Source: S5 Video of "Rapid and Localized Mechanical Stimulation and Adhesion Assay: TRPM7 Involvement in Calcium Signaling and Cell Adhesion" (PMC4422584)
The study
The authors built a device that vibrates a glass probe on a soft gel beside a cultured human umbilical vein endothelial cell (HUVEC), about 6 µm from the cell edge. They test how substrate adhesion and the ion channel TRPM7 relate to the cell's calcium signalling.

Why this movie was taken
It is the example for the "Low Fn" gel, a polyacrylamide gel given no Sulfo-SANPAH crosslinker and only 5% of the normal fibronectin; companion movies show fully treated and uncoated gels. The cell expresses a Cameleon FRET calcium biosensor. Colour shows the YPet/ECFP emission ratio, which is directly related to intracellular calcium; no colour key is given. Single panel, 11 frames, before and after a brief vibration (about 207 Hz). In general, images were taken every 30 s before stimulation and as often as every 5 s after, with a pause to place the probe. No clock, probe position or stimulation mark is printed in the frames supplied. Scale bar 25 µm.

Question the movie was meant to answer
Does the calcium signal in a cell on this gel change after mechanical stimulation, and if so, where and for how long?

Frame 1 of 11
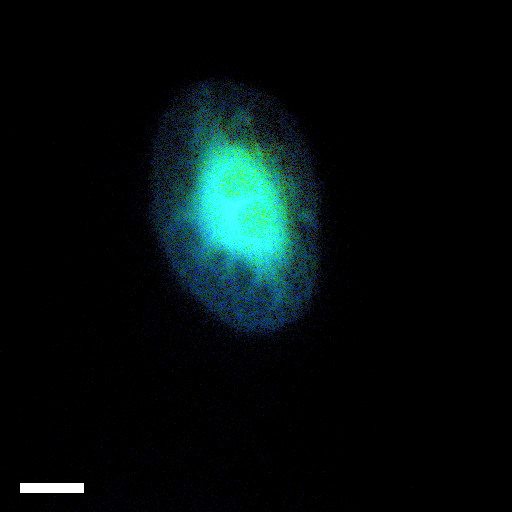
This endothelial cell keeps its cytosolic calcium low by pumping the ion out across the plasma membrane and into the endoplasmic reticulum, so opening channels in either membrane can raise it within seconds. In Cameleon, calcium-bound calmodulin folds onto its target peptide and brings ECFP and YPet closer, raising the emission ratio. The vibration must reach the cell mainly through the gel, then integrins bound to fibronectin, and on to the actin cytoskeleton and membrane, where channels such as TRPM7 may open. Here fibronectin is scarce and not covalently linked to the gel, so the experiment asks whether weak anchorage still passes enough force to trigger a signal.

The cell is presumably at rest, since this first frame should precede stimulation. Despite the sparse ligand it has spread to roughly 65 by 100 µm, with a smooth, oval outline and no obvious long protrusions, which fits limited adhesion but does not prove it. The strong central signal probably marks the thick nuclear and perinuclear region, where more sensor lies in the light path, rather than a calcium hotspot. Two central patches differ slightly in ratio from their surroundings, and the thin periphery is dim and noisy, so its ratio is less certain. This frame serves as the baseline for later change.

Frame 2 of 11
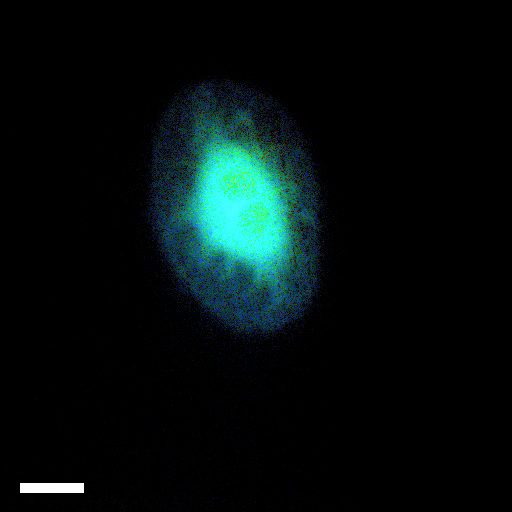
The cell appears to hold its cytosolic calcium near baseline, with leak into the cytosol still balanced by pumping across the plasma membrane and into the endoplasmic reticulum. The Cameleon ratio shows no clear rise in the cell body, and no wave starts at an edge and moves inward. The small differences at the periphery stay within its noise. The strong central signal keeps its extent to within about 1%, so neither the thick perinuclear region nor the sensor it holds has visibly changed.

The cell also keeps its oval outline, with no visible retraction or detachment, so its limited adhesion is stable over this interval. The two central patches persist in place and look better defined, which argues for fixed structures rather than brief calcium release. At about 10–13 µm each, they seem large for nucleoli and could be two nuclei, though that is a guess without a nuclear marker. If this frame still precedes vibration, it supports a steady baseline.

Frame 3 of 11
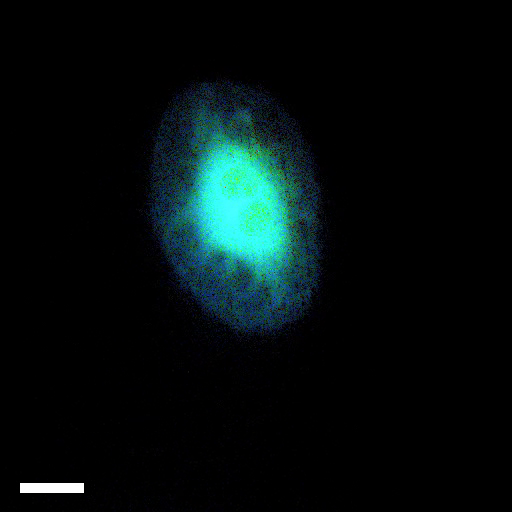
The cell still holds its calcium steady: the Cameleon ratio shows no sustained shift in the cell body, and no edge brightens ahead of the rest. The upper central patch differs slightly less from its surroundings than before while the lower one is much the same, a difference no larger than the frame-to-frame noise. The cell outline also stays put, so its weak attachment is not visibly giving way.

Three similar frames argue against large, slow calcium oscillations, which endothelial cells can produce when agonists drive repeated release from the endoplasmic reticulum. If these frames are about 30 s apart, as is usual before stimulation, a spike lasting only a few seconds could still fall between them. If the vibration has not yet happened, this quiet baseline will make a later rise easier to attribute to it; without a stimulation mark, the lack of change cannot yet be called a failed response.

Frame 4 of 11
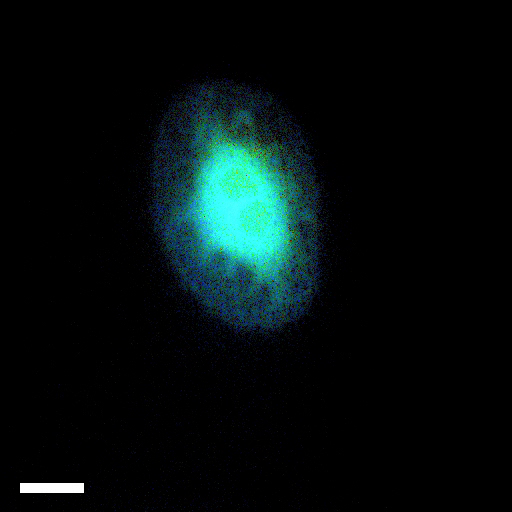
The cell still shows no calcium transient that stands out from noise: no band of changed Cameleon ratio enters from an edge, and the cell body stays near its earlier level. The thin cytoplasm, especially beside the upper perinuclear region, looks slightly shifted and more speckled. A small calcium rise there is possible, because a thin layer has much membrane per volume and entering calcium would change its concentration quickly. However, the speckles scatter toward both ends of the scale and also increase faintly outside the cell, and the first frame had the same shift with the same raised background, so weaker signal or altered background is more likely.

The two central patches and the oval outline stay put, so the cell neither contracts nor peels away. Later frames can test the peripheral shift: real entry should strengthen, spread or decay coherently.

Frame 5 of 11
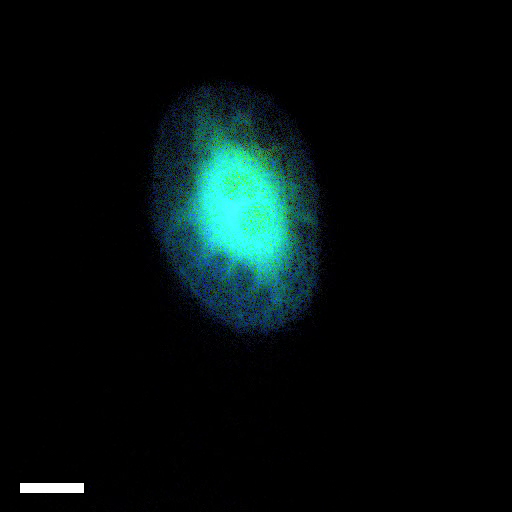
The cell still shows no clear calcium transient, so any channel opening has either not begun or stays too small for its pumps and calcium-binding buffers to let through as a visible rise. The peripheral shift from the last frame has not strengthened or spread inward: the thin cytoplasm stays speckled, while scatter outside the cell has faded. That favours altered background over calcium entry.

The perinuclear cytoplasm beside the lower central patch has shifted slightly toward that patch's ratio, so the patch border is a little harder to see. This only brings it back to the level of the first two frames, after a small dip in the last one, so it is flicker within the resting range rather than a mild, diffuse calcium rise. The resting ratio therefore wanders slightly from frame to frame, and a real signal will have to exceed that wander and stay coherent across a region. The outline remains fixed, so the weak attachment is holding.

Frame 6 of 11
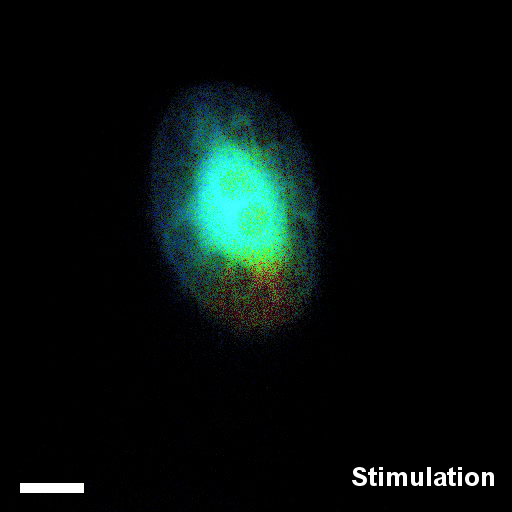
The cell now responds locally: calcium very probably rises in the cytoplasm at the end beyond the lower patch, where the Cameleon ratio shifts coherently across about 50 by 35–40 µm, roughly a quarter of the cell's area. This frame is marked "Stimulation", so the first five frames are the quiet baseline, and none of their flicker comes near this change in size or coherence.

The shift is strongest in the thin cytoplasm and weakens into the adjoining perinuclear edge; it already reaches the lower patch faintly, while the upper patch and opposite end stay near baseline. This pattern fits calcium entering through membrane channels at the end presumably facing the probe, with buffers and pumps slowing its spread; release from nearby endoplasmic reticulum could add to it. In an earlier version of this assay, the probe lay on this side of the imaged cell and chelating external calcium abolished most responses (PMC3203865), which supports entry as the trigger. TRPM7 is a candidate, but the ratio cannot identify the channel. Gel movement or focus could distort the ratio, yet the steady outline and one-sided, graded change favour a real signal. Even this weak anchorage apparently passes enough force to trigger signalling, without visible detachment.

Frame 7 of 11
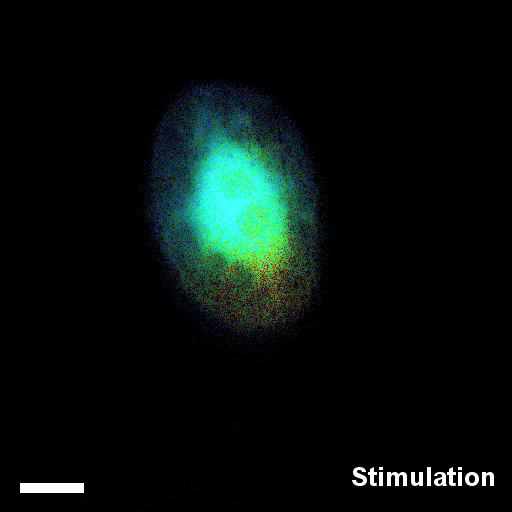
The calcium rise is spreading from the stimulated end into the rest of the cell, without becoming a whole-cell wave. The shifted Cameleon ratio now reaches further to both sides of that end, covering nearly a third of the cell, and its front stands roughly 3–10 µm deeper, moving furthest on the flank beside the lower patch. That patch itself shifts further, which fits calcium passing through nuclear pores if it is a nucleus. Meanwhile the tip, where the shift was strongest, falls back as deeper cytoplasm rises, as expected if calcium is moving inward while fresh entry no longer outpaces buffers and pumps.

The upper patch and far end stay near baseline. If the frames are about 5 s apart, this advance of about 2 µm per second or less fits buffered diffusion; in many cells, regenerative release from the endoplasmic reticulum drives waves at tens of µm per second, which would probably have crossed the cell. The persistence and graded spread strengthen the case for a real signal over focus or gel movement. The "Stimulation" label remains, but in the study's high-speed recording the large gel displacements pass within tens of milliseconds, so the signal probably persists after the force has gone. The outline holds, with no visible detachment.

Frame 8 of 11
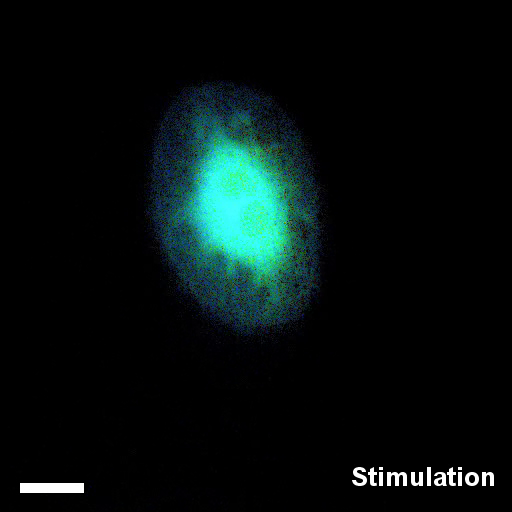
The cell has now cleared most of its local calcium rise: pumping out of the cytosol, with diffusion and buffering, outpaces entry. About four-fifths of the shift in Cameleon ratio at the stimulated end has gone, and the adjoining perinuclear edge has recovered by a similar share. No comparable rise appears at the far end, so the signal faded where it began rather than travelling on. Plasma-membrane calcium pumps and uptake into the endoplasmic reticulum probably did this, once the channels closed or inactivated.

The lower patch has returned to match the upper one. If it is a nucleus, calcium probably passed in and out through its pores, as it does freely in hippocampal neurons (PMC1950097). The stimulated end is not fully at rest: a weak, broad shift remains across its thin cytoplasm and the nearby flank, well above the resting flicker, so some raised calcium is probably still being cleared.

Recovery while "Stimulation" is still displayed fits a label that outlasts the vibration, since the gel moves for only tens of milliseconds in the study's high-speed recording. A passing gel or focus disturbance could also reverse quickly, but the outline stays steady and attached.

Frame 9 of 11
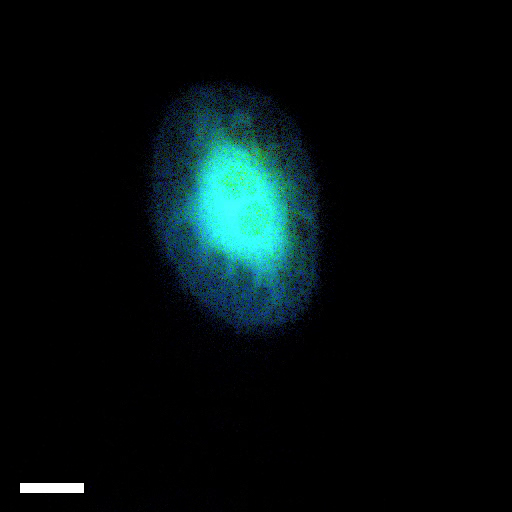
The cell finishes clearing the calcium that was left at its stimulated end, with pumps and diffusion still removing it after entry has largely stopped. The Cameleon ratio falls further across the thin cytoplasm there, along the adjoining perinuclear edge and slightly in the lower patch. Most of the signal disappeared in one interval and this smaller remainder in the next, as expected when pumping slows while calcium nears its resting level and buffers release what they bound.

The "Stimulation" label is now gone, and no new rise starts at that end. The few shifted speckles beside the upper patch were already there before stimulation, so they mark a fixed, weak-signal region rather than a late calcium response. The ratio also dips slightly elsewhere, including the upper patch and the flank away from the response, and the stimulated end settles just below its starting level. YPet bleaching or a small change in signal could cause this general dip, but the clearest fall is where calcium rose, so clearance there remains the main event; a true undershoot of calcium cannot be claimed. The steady outline shows no visible retraction or detachment.

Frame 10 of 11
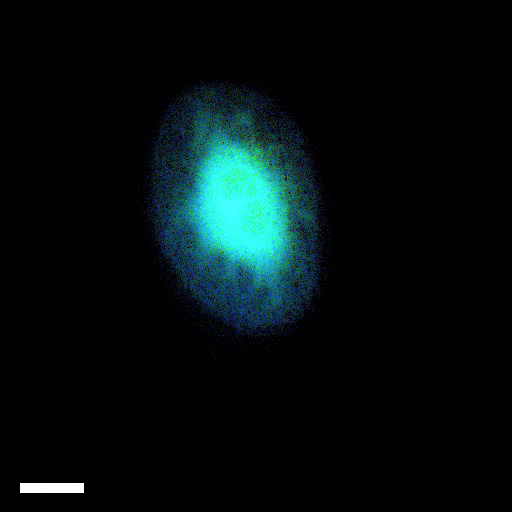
The cell holds its calcium near the resting level, with leak and clearance apparently back in balance. The Cameleon ratio at the stimulated end neither falls clearly further nor rises again, so most of the visible decline ended by frame 9. Nothing suggests a second wave of entry or an oscillation driven by the endoplasmic reticulum, and the far end has not joined in late. The response therefore looks like one brief, local transient, though a spike shorter than the frame interval could be missed.

Both central patches blend more into the perinuclear cytoplasm than they did before stimulation, the upper one, which never clearly joined the response, as much as the lower. Because both fade alike, alongside a slight dip in ratio over the whole cell, bleaching or a general change in signal is likelier than calcium leaving either patch. The speckles beside the upper patch persist along the same flank, as a fixed, weak-signal region would. The outline stays in place, so the brief signal has produced no visible contraction or loss of attachment.

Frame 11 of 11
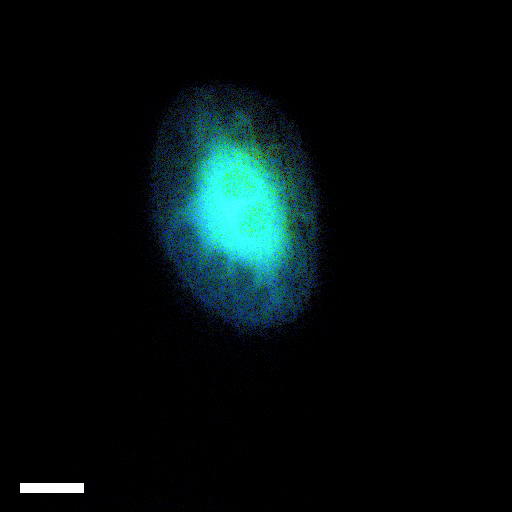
The cell ends the movie with calcium near its resting level, and clearance still appears to balance leak. The Cameleon ratio at the stimulated end shows no coherent second rise. The thin cytoplasm there shifts slightly, but similar speckling appears around much of the cell and at the far end, so weaker signal or a small focus change is likelier than renewed entry. The two central patches remain less distinct than before stimulation, so their fading has persisted and probably reflects bleaching or a general signal change rather than calcium. The outer margin looks fainter than in the last frame, but its brightness and extent are within the range seen before stimulation, so this is not evidence of contraction.

Across the movie, this weakly anchored cell produced one local transient: it appeared in frame 6, spread partway in frame 7, mostly cleared by frame 8 and finished by frame 9, perhaps 10–15 s if frames are 5 s apart. Limited anchorage may have kept entry too small to trigger regenerative release from the endoplasmic reticulum, but the fully treated companion cell also responded only at one end, so local confinement does not itself require weak anchorage. One cell cannot establish either that or TRPM7's role.

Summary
The cell rests with low cytosolic calcium, because pumps in the plasma membrane and endoplasmic reticulum balance leak. Vibration presumably reaches it through the gel, the sparse fibronectin, integrins and cytoskeleton, and opens calcium channels; the movie shows none of these steps directly. Through frames 1–5 (probably about 30 s apart), the Cameleon ratio stayed near baseline. At frame 6, marked "Stimulation", the ratio shifted across about 50 by 35–40 µm at one end, roughly a quarter of the cell, and faintly in the lower central patch; this is very probably a calcium rise, although without a colour key the direction is inferred. In frame 7 the front advanced 3–10 µm further, the lower patch shifted more, and the tip began to fall. About four-fifths had cleared by frame 8 and the rest by frame 9, and it did not return in frames 10–11. A slight later dip in ratio over the whole cell probably reflects bleaching or a signal change. Pumping, buffering and diffusion probably ended the response within roughly 10–15 s, if frames are 5 s apart. The cell did not visibly retract or detach.

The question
The movie answers partly. Yes, calcium signalling changes: frames 1–5 show a quiet baseline, and frame 6 shows a coherent shift confined to one end, presumably nearest the probe. Frame 7 shows limited spread, and frames 8–9 show recovery; the far end never joins. Duration is only approximate, because frames carry no clock. The label is no guide: every companion cell movie examined carries it for three frames, whereas the gel's large displacements pass within tens of milliseconds in the high-speed recording. The probe is not visible, so "nearest the probe" is inferred, though an earlier version of the assay placed it on that side of the imaged cell (PMC3203865). Among the example cells, the fully treated one also responded at one end only, with a longer tail, and the uncoated one showed only a weak rise in one frame. With one cell per condition, this cannot show that weak adhesion limited the response or which channel carried it; the example TRPM7-siRNA cell still showed a rise.

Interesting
1. The signal stopped partway across the cell. Entry may have been too small to trigger regenerative release from the endoplasmic reticulum. In an earlier version of this assay on fully crosslinked fibronectin gels, 80% of HUVECs responded globally and 20% locally; thapsigargin or a phospholipase C inhibitor left mainly local responses, and chelating external calcium abolished most (PMC3203865). This cell resembles the local type. I am fairly sure of the confinement, but not of the cause, since local responses also occur with full anchorage. Repeating those treatments on this gel, with graded vibration, would test for a threshold.

2. The lower central patch joined the transient faintly in frame 6 and more in frame 7, while the upper one stayed near baseline. If these are two nuclei, one cell may have exposed them to different calcium levels, which could affect calcium-dependent transcription. The difference is small and their identity is a guess. Hoechst staining and a nuclear-targeted Cameleon would test it.

3. The cell kept its outline despite the calcium rise, although calcium can activate myosin through calmodulin and myosin light-chain kinase. The pulse may be too brief or local, or weak anchorage may transmit little force. Confidence is low, since small contractions could be missed. Traction-force imaging with beads in the gel, alongside calcium, would test this.

